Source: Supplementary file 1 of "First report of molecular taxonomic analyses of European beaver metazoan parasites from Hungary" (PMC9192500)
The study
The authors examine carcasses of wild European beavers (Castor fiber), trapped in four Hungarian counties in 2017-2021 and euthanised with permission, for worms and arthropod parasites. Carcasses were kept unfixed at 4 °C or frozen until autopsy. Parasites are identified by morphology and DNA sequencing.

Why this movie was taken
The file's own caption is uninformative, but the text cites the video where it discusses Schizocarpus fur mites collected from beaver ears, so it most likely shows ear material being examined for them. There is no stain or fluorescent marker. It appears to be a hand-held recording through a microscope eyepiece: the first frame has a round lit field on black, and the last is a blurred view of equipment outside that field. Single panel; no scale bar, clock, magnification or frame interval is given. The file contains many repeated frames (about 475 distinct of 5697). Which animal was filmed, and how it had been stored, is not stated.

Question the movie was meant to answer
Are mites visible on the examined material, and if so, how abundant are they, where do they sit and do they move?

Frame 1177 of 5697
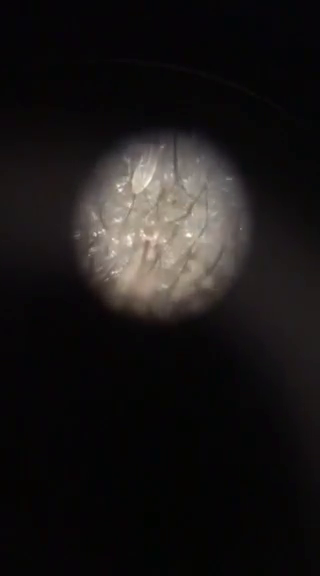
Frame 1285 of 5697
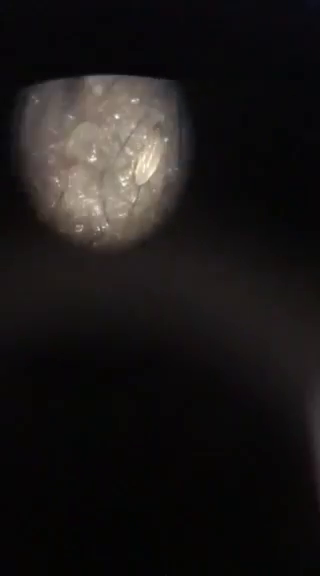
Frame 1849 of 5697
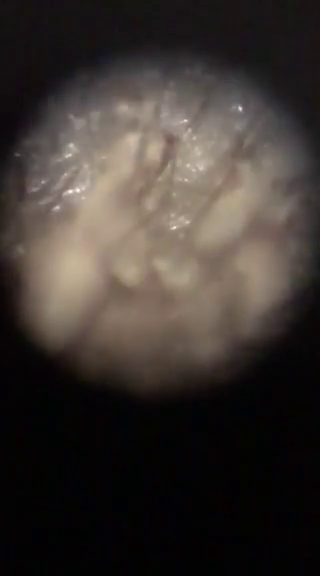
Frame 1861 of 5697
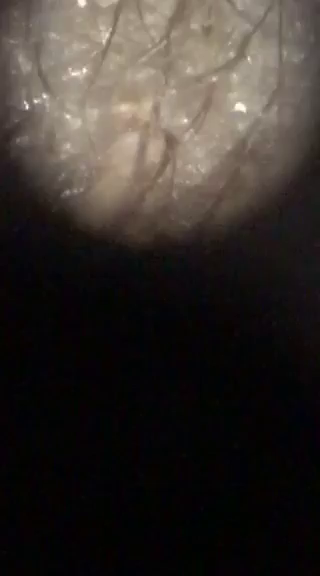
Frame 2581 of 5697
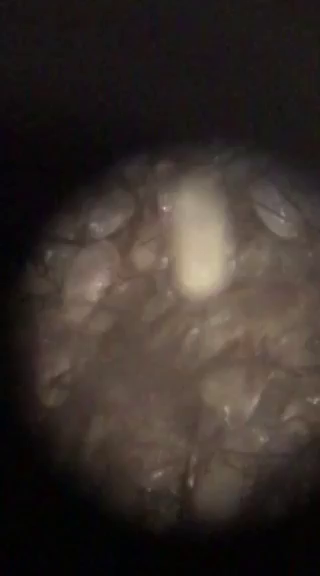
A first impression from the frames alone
Apparently the same patch gains bodies, and the original streaked body is reoriented. In the earlier views (1138, 1626, 2113, 2276) one streaked body lies on one side of the upright hair and the skin on the other side has no comparable body. At 4876-5113 a body still lies on the first side, but its long axis is turned roughly 40 degrees toward crosswise, and a new brown-ended body lies across the hair. More bodies lie below. Hair landmarks suggest the same skin. Mites may have spread from the adjoining crowd during examination, perhaps disturbed by the lamp or by handling; the light is also brighter after the gap near 3700. If so, a single look would misjudge where mites normally sit.

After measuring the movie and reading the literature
Beaver ear mites enter watched skin during filming
Hair-by-hair alignment shows that one patch of dead beaver ear skin, with a single nearly still mite early in the film, holds three clear mite-like bodies (and a possible fourth) in the same checkable area near the end, so at least some were alive and their positions changed during filming.

First, what cannot be tested: the cause. The file has no clock, no untouched ear and no cold-light control, and the camera was away from the patch when the bodies arrived.

Beaver fur mites are usually known from specimens on slides. This hand-held film shows them on the ear, and the question was whether one patch of skin really gained mites.

It did. An upright hair, an elbowed hair to its right, several short hairs and skin glints recur early and late. Seventeen landmarks fit one affine transform between frames 1081 and 5651 with 2.6 px rms error. A template search found the patch at the same place, scoring 0.73-0.78 against 0.21-0.25 for mirrored images and other skin. Two intended decoys turned out to be the same patch.

In four of four registered early frames there is one streaked body, left of the hair. At 5041 there are two, and at 5651 three clear ones and a pale, uncertain fourth. I checked that the sites filled later were visible early: skin texture there repeats at 0.95-0.97 between 1011 and 1081. Two further late bodies lie where early frames are too dark or doubtful, and are not counted. The left body is turned about 26 degrees at 4911-5041 and about 54 degrees at 5651 relative to the early mite; whether it is the same individual is unknown.

Some bodies are alive, in my reading. In steady views, three of six body boxes change (local correlation 0.60-0.63) while nearby skin stays at 0.84-0.92. Against this, the left body is as stable as skin in both late views, one box is ambiguous, and saturation and refocusing weaken the measure. The early lone mite was nearly still (0.91).

Walking from the crowd just below (961, 1841) is the best explanation. Handling is a serious rival, above all for the turned left body: hair tufts sweep past at 4388-4491. The lamp idea is untested; exposure changes along with brightness.

The paper cites the video only for abundance; it warns that beetles, not mites, flee during handling. Fig. 3 fits the bodies; the beetle in Fig. 2 does not. A Swedish study drew ectoparasites from chilled beaver carcasses with a warm hand and counted about 270 Schizocarpus per pair of ears. Mites stirring on a carcass are thus unsurprising. What is added is one verified local redistribution, a caution for micro-site mapping: one movie, one patch, no replicate.

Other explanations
1. Passive displacement by handling: hair tufts and a tissue edge sweep past at 4388-4491, and the reoriented left body, stable in both late views, could have been pushed. About 18% as main cause. Against: other bodies change while the registered skin does not.
2. Different patch: rejected by the one-transform fit and decoys (<1%).
3. Bodies there earlier but unseen: rejected at four sites where early skin texture repeats at 0.95-0.97; NOT rejected at (262,225) and doubtful at (230,215), so both are left out.
4. Skin flakes: about 3%; some have brown ends and some change pose. The pale body could still be debris or a cast skin.
5. Tilt or parallax from a nearer fold: about 2%; fitted anisotropy is small in 1011, 1081, 5041 and 5651.
6. Adult beaver beetles: rejected; Fig. 2 shows a broad, amber-brown, segmented insect.
7. Edited or reordered file, which would reverse gain and loss: cannot be excluded from pixels; 3401-3881 looks like continuous handling of the camera.

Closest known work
Nearest: PMC8176557 (opened for passages). Swedish beaver carcasses kept overnight in cooling rooms or bags; ectoparasites were 'attracted by the warmth' and migrated to a hand laid on the fur; Schizocarpus in all ears examined, mean 270.5 per beaver. Same: live fur arthropods move on a chilled beaver carcass when warmed or handled, and ears carry many Schizocarpus. Differs: the ear mites were preserved in ethanol and counted, with no filmed patch or local redistribution. Left as new: a landmark-verified change of occupancy in one ear patch within one recording.
PMC9192500 (source, opened): beetles, not mites, leave during handling. PMC12291849 (opened for passages): Demodex by skin site; not Schizocarpus movement. PMC8001191 (abstract listed in a check, not opened): live ear mites scored by video-otoscopy in cats.

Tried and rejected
An earlier draft counted 4-5 late bodies; the visibility test removed (262,225), too dark early, and made (230,215) doubtful. That draft also said the brown end stayed within about 6 px; hand readings allow about 8 px. Frames 4641 and 4711, chosen as decoys, proved to be the same patch but show too little of the lower area to count. Template search at scale 1.5 missed 2271 and 2371; at 2.2 it found them (0.44-0.48). Local correlation between early frames across the twofold zoom is itself low (1211 vs 2271: 0.49-0.55), so it was not used as evidence there. Frames 4861-4881 register poorly (0.37-0.44) and were left out. No exact duplicates among kept frames, so no frame rate was derived. No automatic body count, because the lamp saturates parts of 4821-5111. Seven searches of open titles and abstracts found no filmed redistribution of fur mites on a carcass.

